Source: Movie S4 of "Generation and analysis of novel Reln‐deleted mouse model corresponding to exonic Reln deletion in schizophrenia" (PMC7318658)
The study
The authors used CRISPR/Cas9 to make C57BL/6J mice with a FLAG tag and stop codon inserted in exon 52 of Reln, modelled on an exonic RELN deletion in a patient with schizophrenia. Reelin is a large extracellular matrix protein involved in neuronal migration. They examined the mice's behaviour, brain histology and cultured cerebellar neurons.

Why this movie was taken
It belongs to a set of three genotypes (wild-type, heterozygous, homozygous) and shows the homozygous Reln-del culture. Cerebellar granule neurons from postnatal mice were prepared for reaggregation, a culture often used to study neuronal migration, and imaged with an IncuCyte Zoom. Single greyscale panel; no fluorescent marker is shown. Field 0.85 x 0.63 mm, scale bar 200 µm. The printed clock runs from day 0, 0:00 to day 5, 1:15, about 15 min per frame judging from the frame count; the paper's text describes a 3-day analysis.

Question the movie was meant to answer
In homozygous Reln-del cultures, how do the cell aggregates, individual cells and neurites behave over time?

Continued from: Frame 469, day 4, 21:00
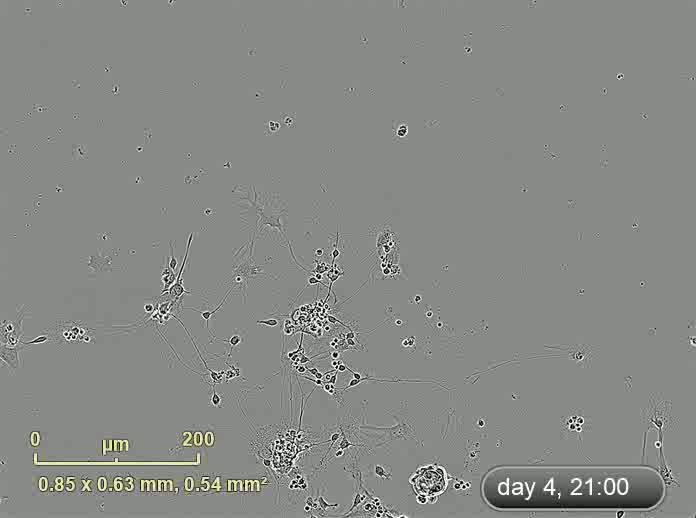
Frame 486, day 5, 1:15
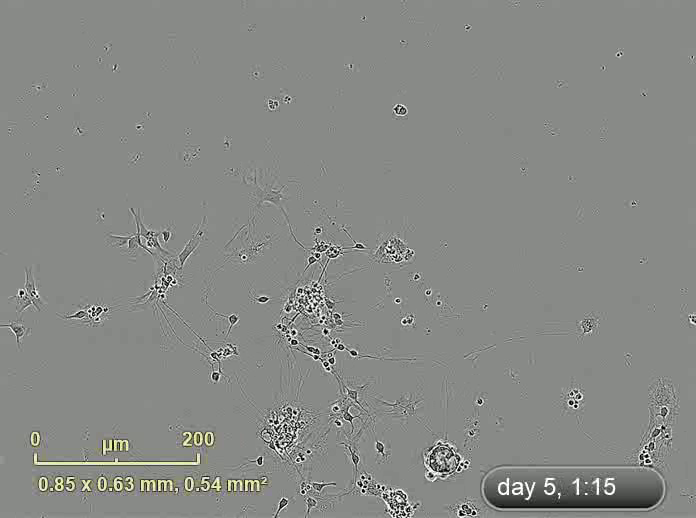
The mutant neurons end the movie still moving, and a fresh bridge replaces weakening tethers. As the parallel neurites between the arc and the large colony's core become fainter, a tapered soma leaves the arc's lower end by 23:45. It advances about 30 µm by 1:15, at roughly 20 µm/h, to meet branched cells beside the core. A process crosses first, fitting translocation behind a leading process.

On the far side, the inner hub's long process gives way to a Y-shaped outgrowth by 23:45, whose arms become several spread, spindle-shaped cells. These are probably glia, leaving granule somata in the hub, still tied to their neighbours by taut neurites.

At the upper clump's outer tip, a soma swings about 30 µm toward the merged cluster, which already contains the former satellite, between 23:45 and 1:15. The cluster rounds up as it arrives, and a short process then nearly or actually joins them.

Adhesion, outgrowth and soma movement therefore persist for five days in this homozygous culture. Whether their rate or directionality is abnormal requires the wild-type movie.

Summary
Cerebellar granule neurons balance cell-cell adhesion against traction on the substrate: processes grow out, grip and pull, and somata follow them. On day 0, compact homozygous clumps attach, extend processes by about 2:30 and shed somata from about 5:00. Through day 1, the large colony opens into a network while the upper clump stays denser, and somata travel both ways along the strand to a third colony. On day 2, links form, break and re-form, somata keep moving at roughly 15-25 µm/h, and a spreading far-side cell apparently divides (12:45 to 13:45). On day 3, outer cells, probably with glia, advance as a satellite and a far-side chain. From about day 3, 21:00 to day 4, 15:30, the third colony's cord parts and the colony rounds up, while the large colony's core pulls away from the upper clump's somata, leaving taut neurites. On day 4 the satellite turns back and merges with the small side group. By day 5, 1:15, dense hubs coexist with motile outliers, and new bridges still form. Actomyosin contraction probably drives the recoil and compaction.

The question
This movie answers the question partly. Homozygous aggregates attach, loosen, then partly re-compact into hubs (day 0, 0:00; day 1, 13:45; day 5, 1:15). Individual somata leave, translocate along processes, stall, reverse and regroup (day 1, 21:15; day 2, 12:15; day 3, 17:00). Neurites extend, bundle, tighten and often detach, so many links are transient. Normal Reelin is therefore not strictly required for outgrowth or soma movement here. In the set's wild-type and heterozygous movies, aggregates extend dense radial halos of fine neurites by about 15 hours and keep a compact core to day 3, with somata spread through the halo; here neurites are sparser and the cells scatter into shifting hubs. But those aggregates start about 215-265 µm long, at least five times the area of the largest complete clump here, so genotype cannot be separated from clump size. With one unlabelled field per genotype and probably mixed cell types, speed, direction and neurite number cannot be called abnormal. Size-matched, tracked replicates of all three genotypes are needed.

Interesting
1. Broad, fringed cells often lead or carry groups of somata (day 2, 12:15; day 3, 17:00; day 4, 13:45 to 20:00), and one of these spreading cells apparently divides (day 2, 12:45 to 13:45). Division points to glia or progenitors rather than migrating granule neurons. Confidence is moderate for leading and for division, and low for identity. Stain afterward for GFAP, BLBP and NeuN with an EdU pulse, or deplete glia.

2. Bright-edged cavities behave differently in each clump. The upper clump's swells to a bubble about 20 µm across and vanishes within 15 minutes (day 1, 6:00 to 6:15); the large colony's core holds cavities on and off until day 4, 8:30; the third colony's persists as that colony rounds up, its interior becoming more textured. They could be enclosed fluid, vacuolated cells or dying zones. The difference is clear; its cause is not. Confocal imaging with membrane, viability and caspase dyes would separate these.

3. The tiniest isolated clumps put out few or short processes and never disperse over five days, unlike larger ones. Neighbours may supply survival factors, glia or adhesion, or these clumps may simply be dead. Confidence is moderate in the pattern and low in the cause, given how few there are. Vary clump size, add conditioned medium and score viability in each genotype.

